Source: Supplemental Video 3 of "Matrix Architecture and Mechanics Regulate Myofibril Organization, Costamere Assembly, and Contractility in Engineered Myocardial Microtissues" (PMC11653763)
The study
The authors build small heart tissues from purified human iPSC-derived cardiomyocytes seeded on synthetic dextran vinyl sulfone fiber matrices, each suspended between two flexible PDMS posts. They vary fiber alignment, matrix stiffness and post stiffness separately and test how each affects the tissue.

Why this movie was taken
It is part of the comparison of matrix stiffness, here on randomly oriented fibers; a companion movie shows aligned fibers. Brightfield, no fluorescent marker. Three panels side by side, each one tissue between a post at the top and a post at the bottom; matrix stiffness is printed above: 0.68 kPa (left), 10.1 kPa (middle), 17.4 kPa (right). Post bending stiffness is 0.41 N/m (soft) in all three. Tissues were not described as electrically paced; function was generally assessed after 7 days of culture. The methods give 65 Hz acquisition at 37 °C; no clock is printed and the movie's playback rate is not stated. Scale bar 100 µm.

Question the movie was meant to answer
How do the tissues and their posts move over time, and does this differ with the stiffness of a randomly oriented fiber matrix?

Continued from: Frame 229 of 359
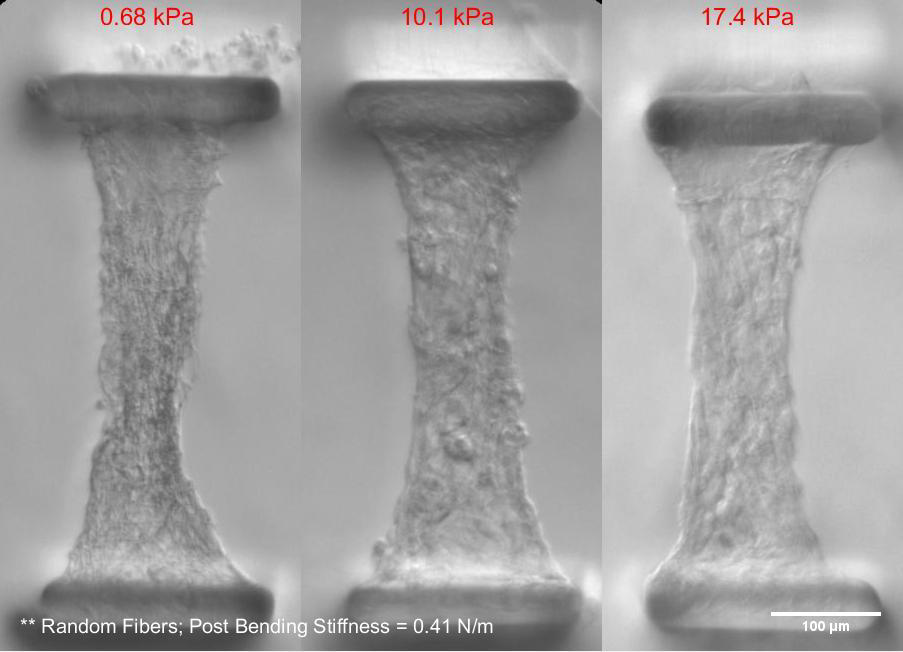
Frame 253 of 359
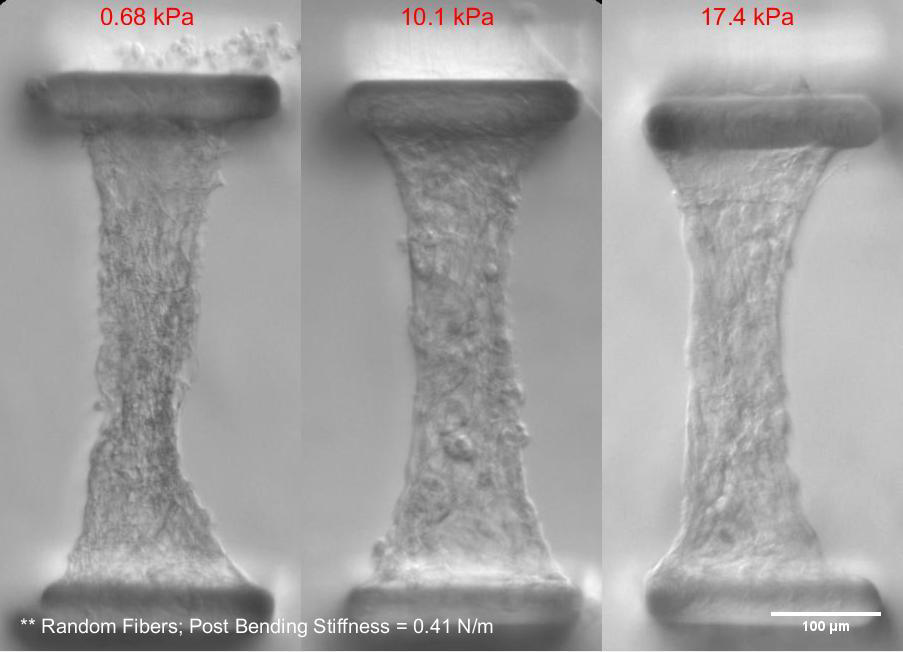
The 0.68 kPa tissue completes the beat it had just begun, and the 17.4 kPa tissue starts its own as that one ends. The softest-mat cells go on shortening for about the first third of the interval, drawing both posts in by about 4-5 µm, and then re-lengthen: the posts return and the waist slides back sideways to rest just before the end. Calcium removal probably sets this phase, with recoil of posts and mat completing it.

The 17.4 kPa tissue rests until the last six or seven frames, then contracts abruptly. One flank moves inward by about 8 µm while the other has begun to shift outward by only 1-2 µm, and each post moves in by about 3-4 µm, roughly 1.5 µN of added pull. The onset falls about 55 frames after the last, supporting steady pacemaking. Its post pull is at least that of the 10.1 kPa tissue, so the stiff mat does not keep the force from reaching the posts.

The 10.1 kPa tissue remains in diastole.

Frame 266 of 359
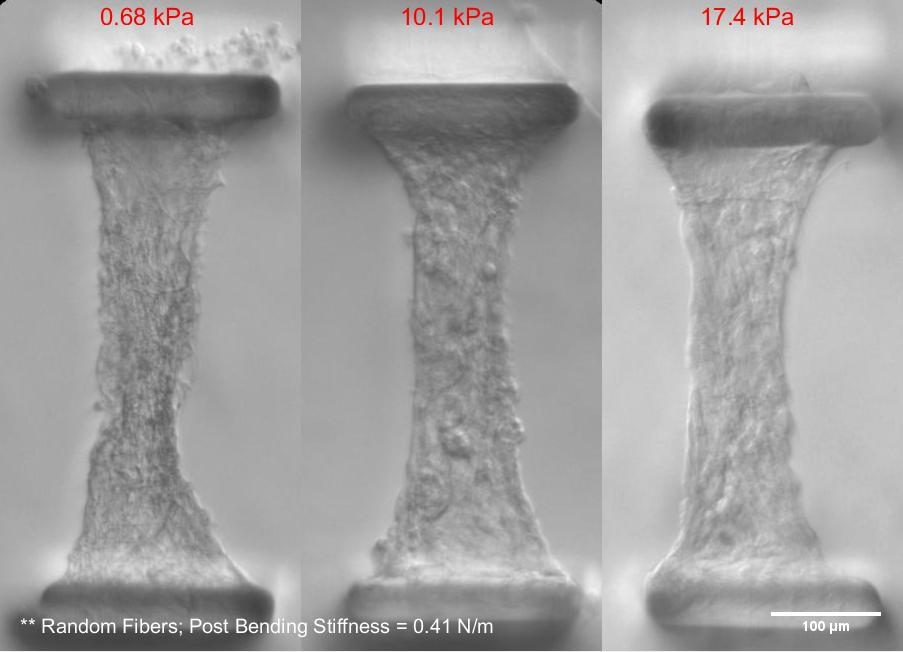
The 10.1 kPa tissue leaves diastole and contracts again while the 17.4 kPa tissue peaks and relaxes. The 10.1 kPa onset falls before mid-interval, roughly 50 frames after the last, which supports steady pacemaking. Over about ten frames its upper post is drawn inward by about 3.5 µm (roughly 1.5 µN of added pull) and its lower post by nearly 3 µm, and the tissue is at its peak as the interval ends. One upper flank narrows by more than 7 µm while the opposite one stays almost still. Cells through the lower third move about 3 µm toward the upper post, nearly the same distance as the lower post, so that segment is mostly carried along, neither shortening nor stretching much. Shortening is concentrated in the upper part of the band, where cells are probably more numerous, better coupled or better oriented.

The 17.4 kPa tissue peaks early, then its posts ease out by about 2-3 µm, the crease below the anchor moves back and its flank moves outward, as expected when crossbridges detach and mat and post recoil.

The 0.68 kPa tissue stays in diastole, its posts and waist steady.

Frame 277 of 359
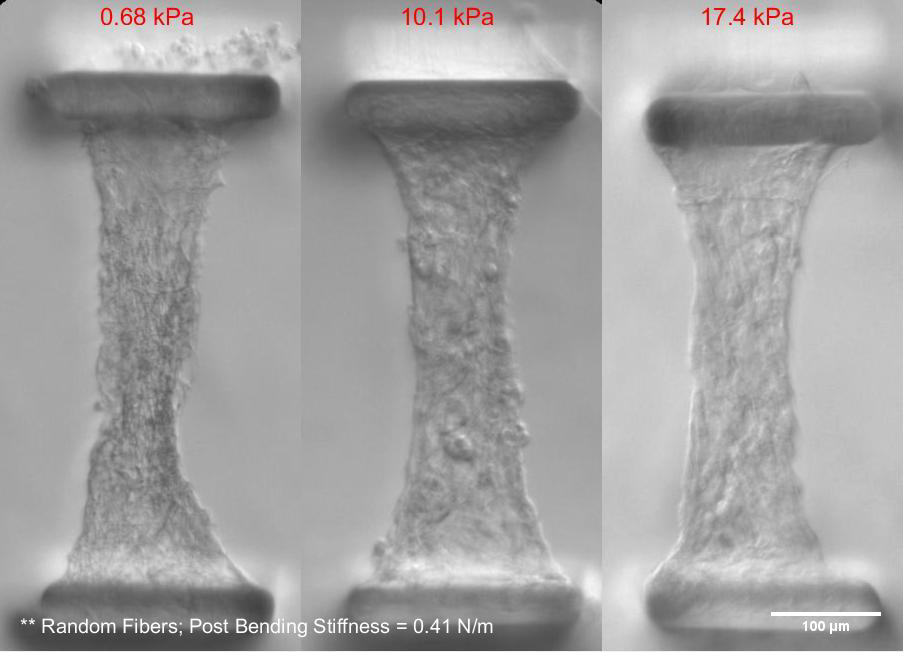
The 10.1 kPa tissue relaxes from the peak it had reached in the last note. Both posts ease outward, by about 3-3.5 µm at the upper and nearly 3 µm at the lower, with most of the movement after the first few frames, and its upper flank spreads. Cells below mid-length slide about 3 µm back toward their starting place together with the lower post. The tissue as a whole therefore re-lengthens by about 6 µm, twice what either post shows alone, and most of this comes from the upper part of the band. That supports an unevenly shared contraction, with the lower segment carried along and returned as calcium falls and crossbridges detach.

The 17.4 kPa tissue finishes relaxing: its posts give back another 2 µm or so and one flank moves outward by about 5 µm, while the other shifts the same way by about 2 µm. Its relaxation thus includes some sideways shift, probably from unevenly distributed tension across the band.

The 0.68 kPa tissue stays in diastole, its posts and waist steady, although its interval of about 54 frames makes another beat due soon.

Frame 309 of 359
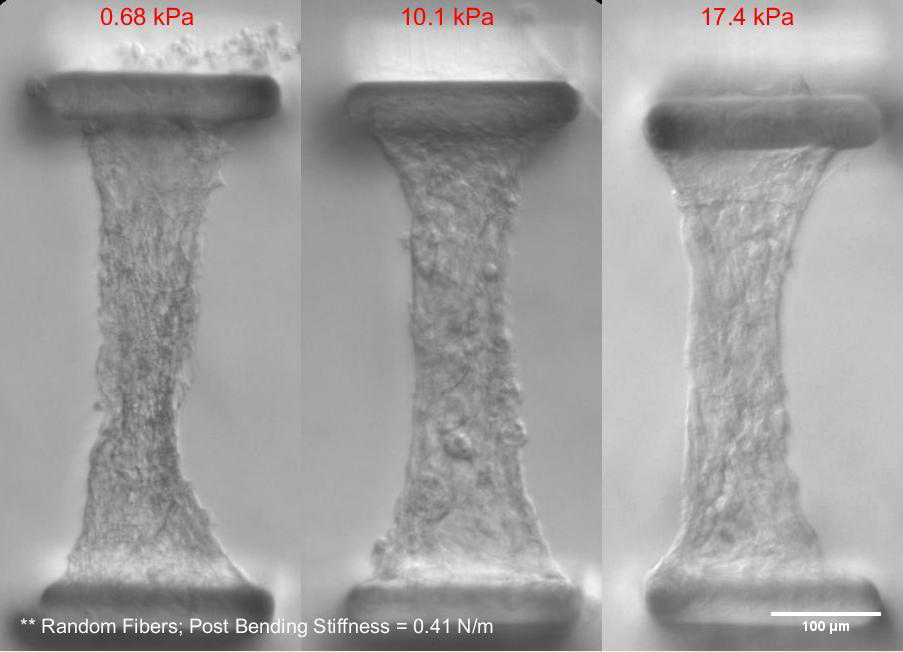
The 0.68 kPa tissue completes the beat that was due, and the 17.4 kPa tissue then starts its own. The softest-mat cells begin contracting about four frames in, drawing both posts inward by about 4-5 µm and swinging the waist sideways by roughly as much. They peak near mid-interval, then re-lengthen over about fifteen frames to their previous resting shape. That repeated recovery fits elastic recoil of posts and mat once calcium falls. The gap since the last onset is about 55 frames, so pacemaking remains steady.

The 17.4 kPa tissue rests until about the last seven frames, then contracts almost to its peak, pulling each post inward by about 3-5 µm. One flank moves in by more than 8 µm at mid-length while the other shifts outward by about 2 µm. Flank movement therefore overstates cross-band shortening; part of it is sideways bending, probably from uneven tension.

The 10.1 kPa tissue rests until the last two or three frames, then starts its next beat on time, its posts in by about 1 µm and one upper flank by about 4 µm.

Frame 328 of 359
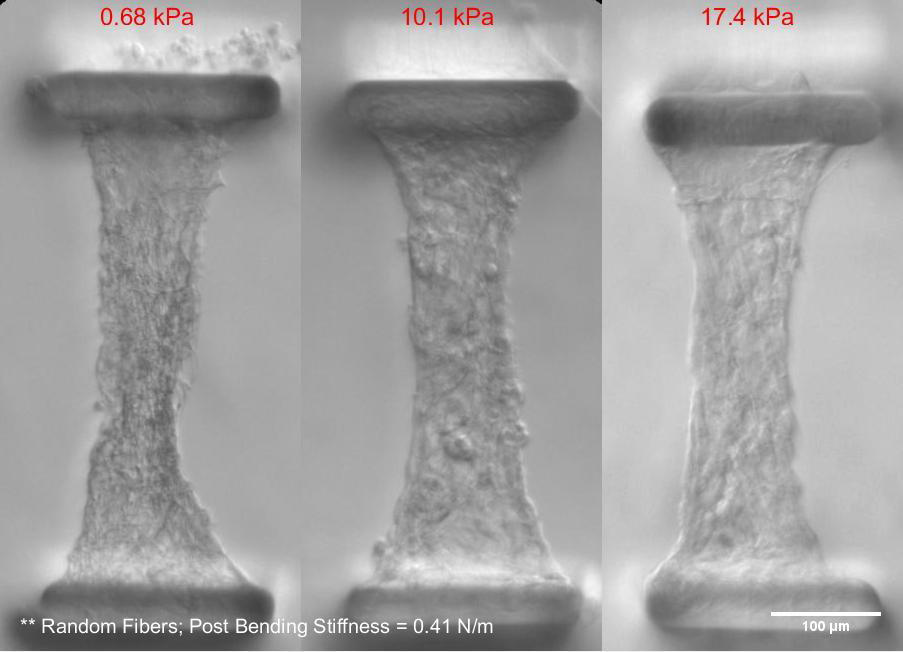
The 10.1 kPa tissue completes the beat begun in the last note, overlapping the relaxation of the 17.4 kPa tissue. The 10.1 kPa cells draw their posts in by another 2 µm or so over about eight frames, are half re-lengthened by two-thirds through the interval and reach rest as it ends. Its onset now trails that of the 17.4 kPa tissue by about five frames, after lags of about 14 and then 9 in the last two beats. This drift suggests two independent pacemakers, with the 10.1 kPa tissue beating slightly faster, rather than synchrony.

The 17.4 kPa tissue peaks and stays shortened for the first several frames, then relaxes: its posts ease out by about 4-5 µm. At mid-length one flank moves outward by up to 9 µm while the other shifts back inward by about 3 µm, supporting sideways bending during the beat. Calcium removal probably frees crossbridges, letting post and mat recoil.

The 0.68 kPa tissue remains in diastole.

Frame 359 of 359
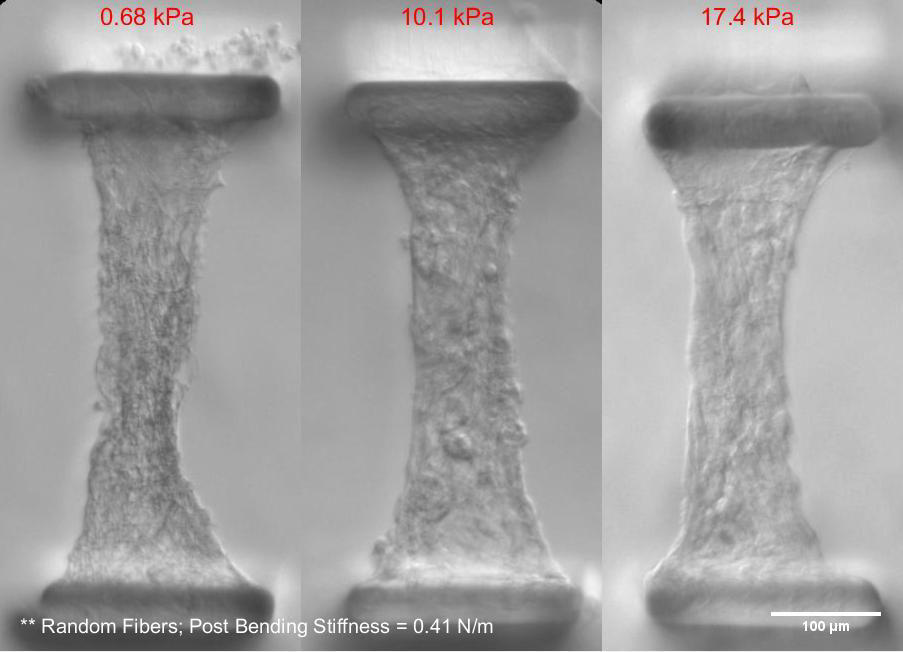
The 0.68 kPa tissue completes another beat, and the 17.4 and 10.1 kPa tissues begin theirs as the movie ends. The softest-mat cells rest at first, then shorten to a peak just after mid-interval, their posts in by about 4-5 µm and their waist swinging to the usual side before posts and waist settle back. This onset again comes about 55 frames after the last, and the full recovery supports elastic recoil once crossbridges detach.

The 17.4 kPa tissue stays in diastole until the last few frames. Its posts then move inward by about 3 µm and one flank by about 5 µm while the other barely moves, repeating the uneven, sideways-bending contraction. The 10.1 kPa tissue rests until the last two or three frames; its posts are then in by about 1 µm and one upper flank by nearly 4 µm, so its next beat has begun almost together with that of the 17.4 kPa tissue.

Across the movie, each tissue pulls its posts by a few micrometres, repeatably and at similar intervals. Post travel does not fall steadily with stiffness, being smallest at 10.1 kPa. The clearer difference is in how the tissues deform, which single tissues cannot tie firmly to matrix stiffness.

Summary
Each tissue is a sheet of coupled iPSC-cardiomyocytes on a random fiber mat. It shortens abruptly against two soft posts, then re-lengthens at about the same peak speed but with a longer tail, probably as calcium is cleared, crossbridges detach, and posts and mat recoil. Calcium and voltage were not visible. All three beat throughout without a missed beat. The 0.68 kPa tissue began beats near frames 8, 62, 117, 171, 226, 281 and 336; the 10.1 kPa tissue near 9, 58, 107, 157, 206, 256, 307 and 357; the 17.4 kPa tissue near 29, 83, 137, 192, 247, 302 and 355. Intervals averaged 54.5, 50 and 54.5 frames, or about 0.84, 0.77 and 0.84 s if every 65 Hz frame is shown in sequence. The 10.1 kPa tissue drifted relative to the others, while the other two kept a steady 21-frame offset because their rates happen to match. Both posts moved in every beat, by about 2.5-5 µm each, or 1-2 µN at the quoted stiffness, and each tissue returned to its resting shape.

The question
Movement over time is clear: the tissues beat steadily and draw both posts inward by the same amount each time. A graded dependence on stiffness is not. Each post moved about 4-5 µm at 0.68 kPa, 2.5-3.5 µm at 10.1 kPa and roughly 4-5 µm at 17.4 kPa, the last less certain because post edges gave 2-6 µm. The stiffest mat therefore did not clearly lower post pull, and rate did not follow stiffness. Shortening lasted slightly longer at 17.4 kPa (about 16 frames above half-peak, against 14 and 12). In the companion movie with aligned fibers, posts moved at least 9 µm each at 0.68 kPa, about 3-5.5 µm at 10.1 kPa and about 2.5-4 µm at 17.4 kPa. A soft mat thus seems to help most when fibers are aligned. With one tissue per condition this could be tissue-to-tissue variation; replicates are needed.

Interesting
1. The 10.1 kPa tissue contracts unevenly. One upper flank pulls in by over 7 µm while the opposite one stays still, and the lower third moves about 3 µm with the lower post, hardly changing length (214, 266, 277). Shortening sits mostly in the upper band, so post travel averages over active and passive segments. I am sure of the motion, less of the cause. Strain maps with calcium imaging and sarcomere labelling would test it.

2. The 17.4 kPa tissue bows sideways: one flank moves in by almost 10 µm while the other moves out by about 3 µm and lags by a few frames (253, 309, 359). The 0.68 kPa waist also swings 4-5 µm sideways while hardly narrowing. Tension is probably uneven across the band because of cell density, fiber layout or post attachment; its link to stiffness is weak. Imaging fibers and cells in replicates would help.

3. Rates were alike on the softest and stiffest mats. In single iPSC-cardiomyocytes on PDMS, rhythmic cells beat faster and shortened more at 1.5 kPa than at 15 or 28 kPa (PMC8416903), so a fiber mat with coupled cells may behave differently. Confidence is low. Longer recordings of many tissues, with voltage dye, would test this.

